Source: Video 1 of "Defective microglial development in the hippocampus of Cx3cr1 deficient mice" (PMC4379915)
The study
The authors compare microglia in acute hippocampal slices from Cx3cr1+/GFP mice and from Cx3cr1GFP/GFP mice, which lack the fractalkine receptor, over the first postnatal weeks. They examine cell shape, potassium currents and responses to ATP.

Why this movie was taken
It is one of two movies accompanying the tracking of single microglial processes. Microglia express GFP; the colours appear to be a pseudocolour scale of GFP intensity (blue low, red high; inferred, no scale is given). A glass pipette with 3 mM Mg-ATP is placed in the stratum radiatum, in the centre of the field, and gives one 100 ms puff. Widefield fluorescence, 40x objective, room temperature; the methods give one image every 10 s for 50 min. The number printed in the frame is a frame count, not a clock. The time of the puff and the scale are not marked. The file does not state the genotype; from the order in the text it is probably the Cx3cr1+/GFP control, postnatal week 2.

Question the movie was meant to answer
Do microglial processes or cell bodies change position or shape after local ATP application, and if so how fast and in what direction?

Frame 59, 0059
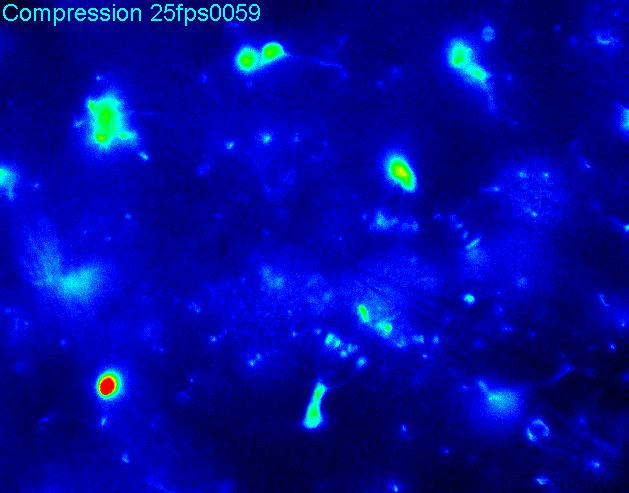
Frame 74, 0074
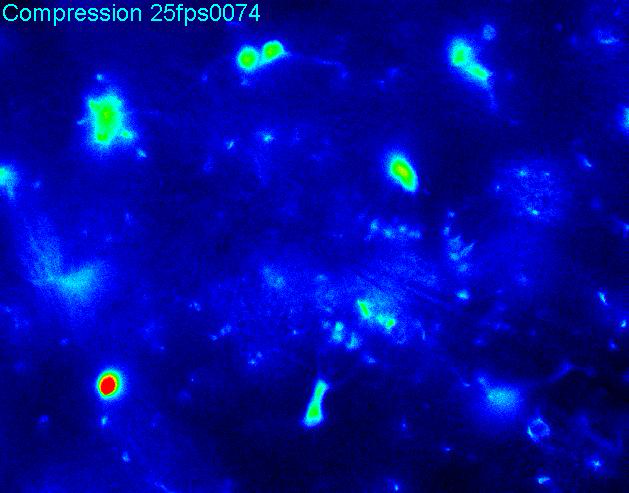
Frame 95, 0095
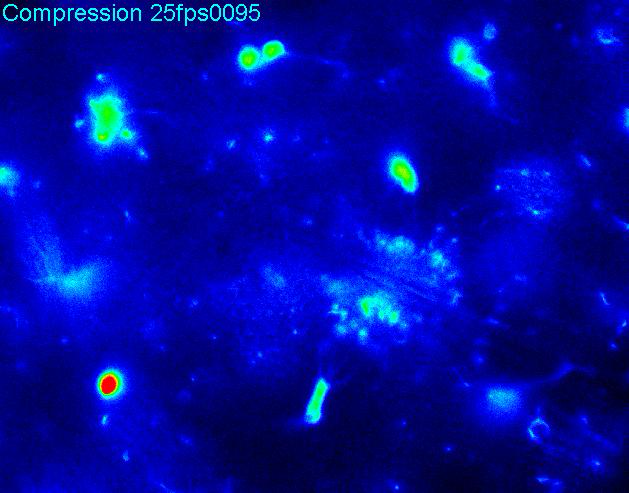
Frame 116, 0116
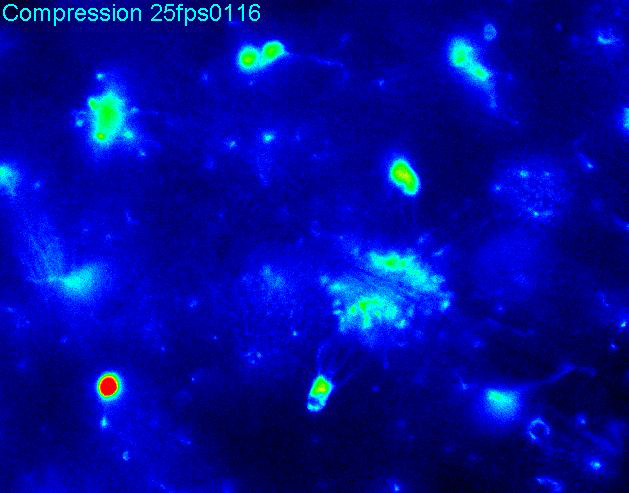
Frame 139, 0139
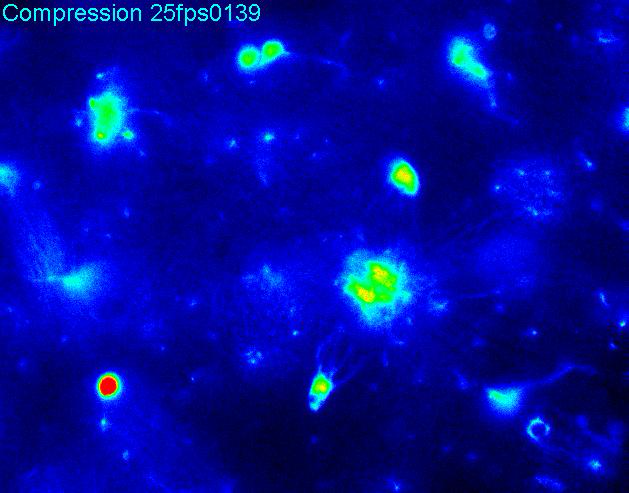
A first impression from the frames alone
The GFP-rich centre of the teardrop cell jumps forward as its rear draws up, resembling saltatory soma or nuclear translocation. The GFP maximum starts in the rear bulb. The body becomes an even rod by about frame 95, and by frame 113 the maximum sits at the front, where the process fan begins, with a dim hollow behind it. The rear later re-extends as a tail. This order of neck widening, forward shift and rear collapse resembles nuclear translocation into a leading process in migrating cells. It would mean a local ATP cue can start a body-movement programme that then stalls, not only process growth. The hollow could be a vacuole, a thin region or a defocus effect.

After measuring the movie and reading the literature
Microglia body squeezes forward along its own process
In one microglial cell near an ATP source, the bulk of the cell body shifts about 9 µm towards the source by stretching into a dumbbell, filling the front and drawing up the rear; one cell in the second movie makes a similar move, but most cells in both movies stay put.

Three things this material cannot test: whether the nucleus moves (no nuclear label), whether ATP starts the movement (no marked puff, no unstimulated movie), and whether cell height changes (no z-stack). What follows is about GFP-filled shape.

The described event is real in one cell, 1 of 8 bodies tracked in the main movie. The teardrop cell starts as a rear bulb. At frames 28-33 the bulb dims and lengthens into the process ahead. It is then a dumbbell for about sixty frames while the front gains. The halves are equal at frame 95; the front holds 82% at frame 113 and 89% at 132. Meanwhile the rear edge draws up about 15 px and the front edge moves 5 px. The front widens from 10 to 17.5 px, near the bulb's original 15, and the rear area falls from 362 to 89 px. The 'jump' is a switch between two peaks during a continuous transfer. The bulk ends about 9 µm nearer the source, stalls, and slips back by about a third.

Drift is under half a pixel and sharp reference bodies hold still. Two measurements limit the reading: the cell had lost 22% of its signal before the window, and the remnant is not clearly narrower than the bulb. So some tilt or height change, or a nucleus left behind, is not excluded.

One cell in the second movie, probably the knockout, repeats the main sequence and points at the source. Its rear is partly hidden by the printed label, so signal conservation is untestable, and it passes through focus. Three sharp neighbours there do not approach the source.

I conclude that the cell body translocates into its leading process in these two cells. Nuclear passage is likely but inferred. A programme started by ATP is unsupported beyond direction in two cells, and most bodies do not follow. The hollow may be a vacuole or a fold gap. Clock times are uncertain, since Methods give 10 s per frame but the figure labels fit about 15 s.

The paper analyses processes only; its Fig 3A shows the shifted body without comment. The nearest paper opened, PMC12157537, already describes soma translocation along an extended process in diseased slices and cites the same in embryos. What is left is the dumbbell sequence in postnatal tissue near a point ATP source: a new case of a known kind.

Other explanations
1. Focus or stage drift (about 0.08 as full explanation): against it, field shift at most 0.4 px and stable reference bodies in frames 95-132. For it, focus-like changes occur in other cells, and the cell's own signal fell 22% before frame 85, so tilt or height change may contribute.
2. Cytoplasm flows forward while the nucleus stays behind (about 0.25): GFP normally fills both, so this is not excluded. Against it, the remnant's area falls from 362 to 89 px; for it, the remnant is still 9-18.5 px wide at frames 113-132, not clearly narrower than the bulb.
3. Hollow is the nucleus (about 0.05): unlikely, as GFP normally enters nuclei and the hollow is small, irregular and transient. Vacuole or fold gap are more likely and cannot be told apart.
4. Two overlapping cells changing focus (about 0.05): against it, a continuous body, and a rear maximum that drifts forward before merging.
5. Movement unrelated to ATP, such as migration after slicing (about 0.4): fully untested; the two directions argue weakly against it.

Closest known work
Nearest opened: PMC12157537 (passages): in prion-infected slices microglia extend processes, then the soma translocates along one while others retract; it says embryonic microglia do the same (citing Smolders, not opened). Same: process first, soma second, Cx3cr1-GFP slices. Differs: disease or embryo, 5-min frames, no point ATP source. Left as new: the dumbbell shape sequence in postnatal tissue beside a point ATP source, in two cells.
PMC13365027 (passages opened): mobile somata in aged slices; young adult somata largely stationary.
PMC4916329 (passages opened): processes move to axons through ATP and glutamate; no soma migration observed.
PMC7982483 (review, passages opened): embryonic slice migration; no matching mechanism in the passages.
PMC7490296 (abstract only): two-step saltatory migration in neurons.
PMC5965271 (P2Y12-dependent microglial translocation, by title) could not be opened: an unread lead that may narrow the novelty.

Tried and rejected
True instantaneous jump: rejected, the maximum switches between two peaks. Splice and lateral drift: rejected. General movement of somata to the source: rejected. Lower-left cell as a repeat: set aside, its area falls to about a quarter as it sharpens. My earlier claim that the rear remnant is narrower than the bulb: withdrawn after measuring. Signal conservation in video_2: withdrawn, the label masks the rear. Misplaced reference boxes in checks were redone in a check. Video_2 'upL2' body lost to defocus. A check gave no output; a check stopped part-way and was completed in a check. Search for microglial nucleokinesis returned none.

